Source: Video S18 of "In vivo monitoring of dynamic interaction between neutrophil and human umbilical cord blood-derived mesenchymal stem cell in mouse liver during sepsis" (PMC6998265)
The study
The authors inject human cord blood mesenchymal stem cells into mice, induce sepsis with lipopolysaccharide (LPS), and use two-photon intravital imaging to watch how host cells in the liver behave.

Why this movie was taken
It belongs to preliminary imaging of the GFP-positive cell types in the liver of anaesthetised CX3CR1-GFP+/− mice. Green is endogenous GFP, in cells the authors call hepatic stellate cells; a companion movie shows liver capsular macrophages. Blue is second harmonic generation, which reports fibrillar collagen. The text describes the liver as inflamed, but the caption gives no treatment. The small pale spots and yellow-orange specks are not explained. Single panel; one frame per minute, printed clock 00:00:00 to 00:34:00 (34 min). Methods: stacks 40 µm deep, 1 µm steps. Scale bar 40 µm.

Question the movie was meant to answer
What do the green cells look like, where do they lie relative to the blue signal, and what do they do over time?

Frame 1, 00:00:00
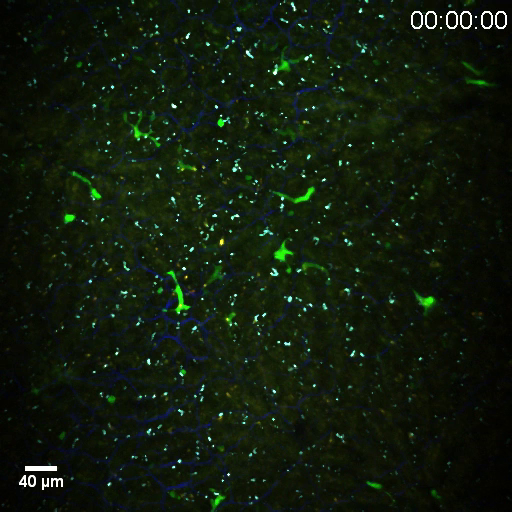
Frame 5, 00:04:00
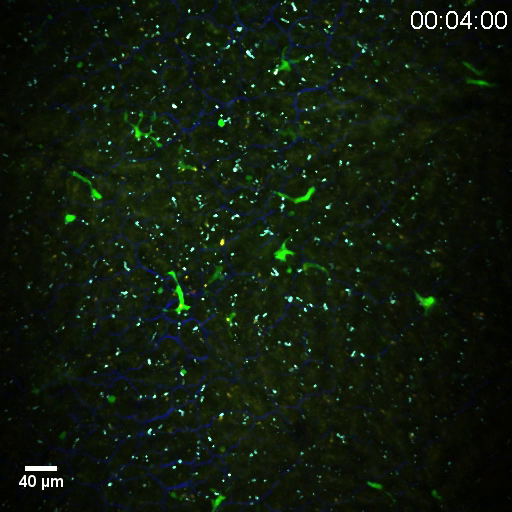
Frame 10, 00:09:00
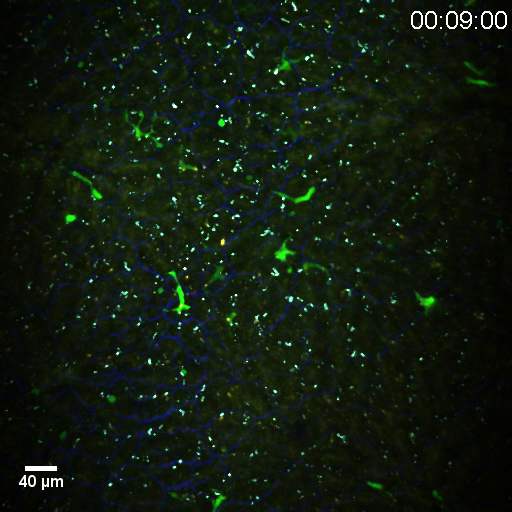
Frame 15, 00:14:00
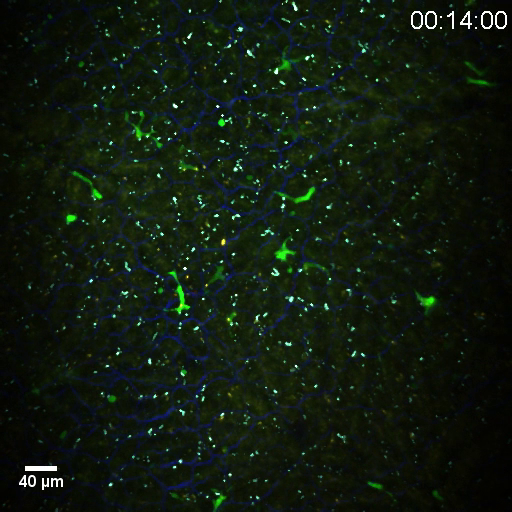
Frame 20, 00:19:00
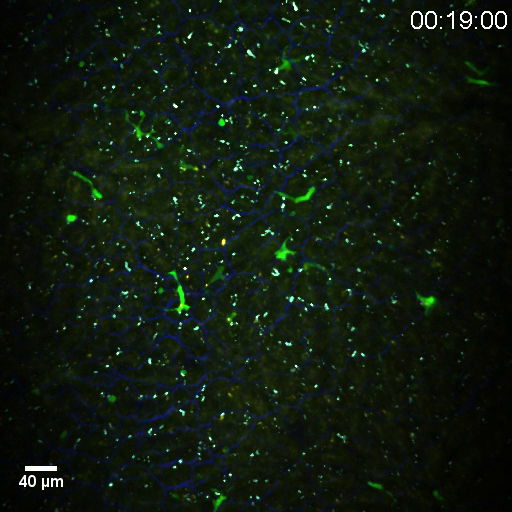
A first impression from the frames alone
Pale spots mostly lie outside the CX3CR1-GFP cells, which may be evidence against the stellate label. Seen: small pale spots, often short rods, pairs or clusters, fill the parenchyma and keep their pattern for 34 min. The few GFP-positive cells are far sparser, and most of their bodies and arms are not filled with such spots. Established: quiescent stellate cells store vitamin A droplets that are strongly autofluorescent under two-photon excitation, and CX3CR1 reporters mainly mark myeloid cells. Inference: if the spots are retinoid droplets, they would mark the real stellate population, and the GFP cells would be a separate, probably myeloid set. If the spots are hepatocyte lipofuscin or lysosomes, the test fails, and activated stellate cells could also have lost their droplets.

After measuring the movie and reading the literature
Pale liver spots lie mostly outside green cells
Hundreds of stationary pale glowing spots in a mouse liver lie almost entirely outside the sparse green cells the authors call stellate cells, but cells labelled macrophages overlap the spots no more than chance either, so the spots alone cannot say what the green cells are.

What is missing comes first. No spectrum, single planes or marker stain exists for this movie, so the identity of the pale spots and of the green cells cannot be tested directly. What can be tested is whether spots sit in green cells, and whether that tells one cell type from another.

They do not sit there more than chance. After removing green bleed, 4 of 522 spots fall in green objects, shifted masks give 5.9, and 16 of 20 objects hold none. Spots pasted into green cells were found again at 83-88%, so green light does not hide them. Earlier weak-threshold counts showed an excess inside, which disappeared with the correction. The result is lack of packing, not active exclusion. Most spots stay put: 77.5% are within 5 µm after 20 minutes, although only 63% match within 2 pixels over 34 minutes.

The inference from this is weak. Cells the authors call capsular macrophages give the same chance overlap, 25 of 472 against 21.6, and the LPS movie shows a slight excess at the weakest threshold, 20 of 570 against 11.3. A test that macrophages and supposed stellate cells both pass cannot separate them. Nor are the spots shown to be vitamin A. They are broad-band, excited at 880-900 nm and lose 17-27% of brightness in 34 minutes with a focus shift, which fits lysosomal granules or lipofuscin at least as well. They are as numerous in the one saline control movie as after LPS.

A better clue lies in that control. Six of 13 green tracks crawled faster than 1 µm/min net, the farthest 53 µm, and crops show bright round cells passing stationary spots; two tracks may be one cell. Seven tracks did not. In the main movie none of 27 crawled, so the two may be different populations. Crawling is not expected of stellate cells, and round crawling cells at rest with branched sessile ones in inflammation are already described for this reporter in liver as monocytes and macrophage-like cells (PMC4072804). I infer that the 5-6 crawling control cells are leukocytes (about 90%) and that the branched cells here are mainly myeloid (about 75%); the second is untested.

The source neither mentions nor plots the spots in the passages read, though Figures S3 and 5 show them. The biology is known; only the spot count is new. Desmin and F4/80 staining plus a spot spectrum would decide.

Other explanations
1. Spots are retinoid droplets of GFP-negative stellate cells (about 35%). For: short pairs and clusters, weak enrichment near the blue network, static, GFP-independent. Against: broad-band colour reaching red, only 17-27% loss in 34 min, excitation at 880-900 nm, unlike the 366 nm one-photon assay of PMC3932198. Deciding test (spectrum, fading at short wavelength) cannot be run here.
2. Spots are hepatocyte lysosomal or lipofuscin granules (about 50%). For: broad-band, slow fading, same in control and LPS. Against: the weak enrichment near the blue network; no hepatocyte or canaliculus landmark to test. If true, the spots say nothing about the GFP cells.
3. GFP cells in the main movie are stellate cells that lost droplets (about 20%). For: branched and sessile (0 of 27 crawl), as the authors argue. Against: in the saline control 0 of 408 spots lie in 4 segmented GFP objects, but chance is only 0.4, so this control has almost no power; droplet loss within 6 h of LPS is unlikely (inference).
4. Artefact of GFP masking, projection or compression. Masking excluded by pasted spots. Compression made a false excess, not a false absence. Projection could only add overlap.
5. Orange phagolysosome specks inside GFP cells: 11 of 80 before, 1 of 49 after GFP-bleed correction; rejected.

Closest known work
Nearest: PMC4072804 (opened), intravital CX3CR1-GFP/+ mouse liver. Same: round GFP cells crawl in sinusoids of uninfected mice as patrolling Ly6Clow monocytes (2-21 µm/min instantaneous); in inflammation, GFP cells with extended processes and macrophage-like shape are sessile. Differs: Schistosoma granulomas rather than LPS, no autofluorescent-spot test; net speeds here (up to 2.1 µm/min; median step 0.88 µm/min) are at or below its lower end. Left as new: only the count of spots against GFP cells in this data set.
PMC10945343 (opened): liver CX3CR1-GFP cells treated as monocytes/macrophages, stellate cells identified by αSMA; no spot analysis.
PMC9330531 (opened): subcapsular CX3CR1+ dendritic cells and capsular macrophages.
PMC12913479 (opened): review; passages list stellate cells as CX3CL1 source and leukocytes as CX3CR1+ responders.
PMC3932198 (opened): stellate vitamin A seen as spots in intravital mouse liver at 366/450 nm; no CX3CR1.
PMC9456374 (opened): two-photon liver lipid imaging at 800 nm; no stellate or vitamin A passage found.
PMC3174979, PMC11999924, PMC9102395: not opened, search listings only.

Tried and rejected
Weak-threshold excess of spots in GFP cells: gone in the main movie and V17 after bleed/texture correction, small remainder in V20. Orange specks in GFP cells: gone after bleed subtraction. Distance to blue network: weak, masked on the ridge, not usable. Fading as retinoid test: confounded by focus and similar to GFP loss. LysM control: blue channel empty. Spots as LPS response: counts similar in saline control. Control movie as a droplet-loss test: too few GFP objects for power.

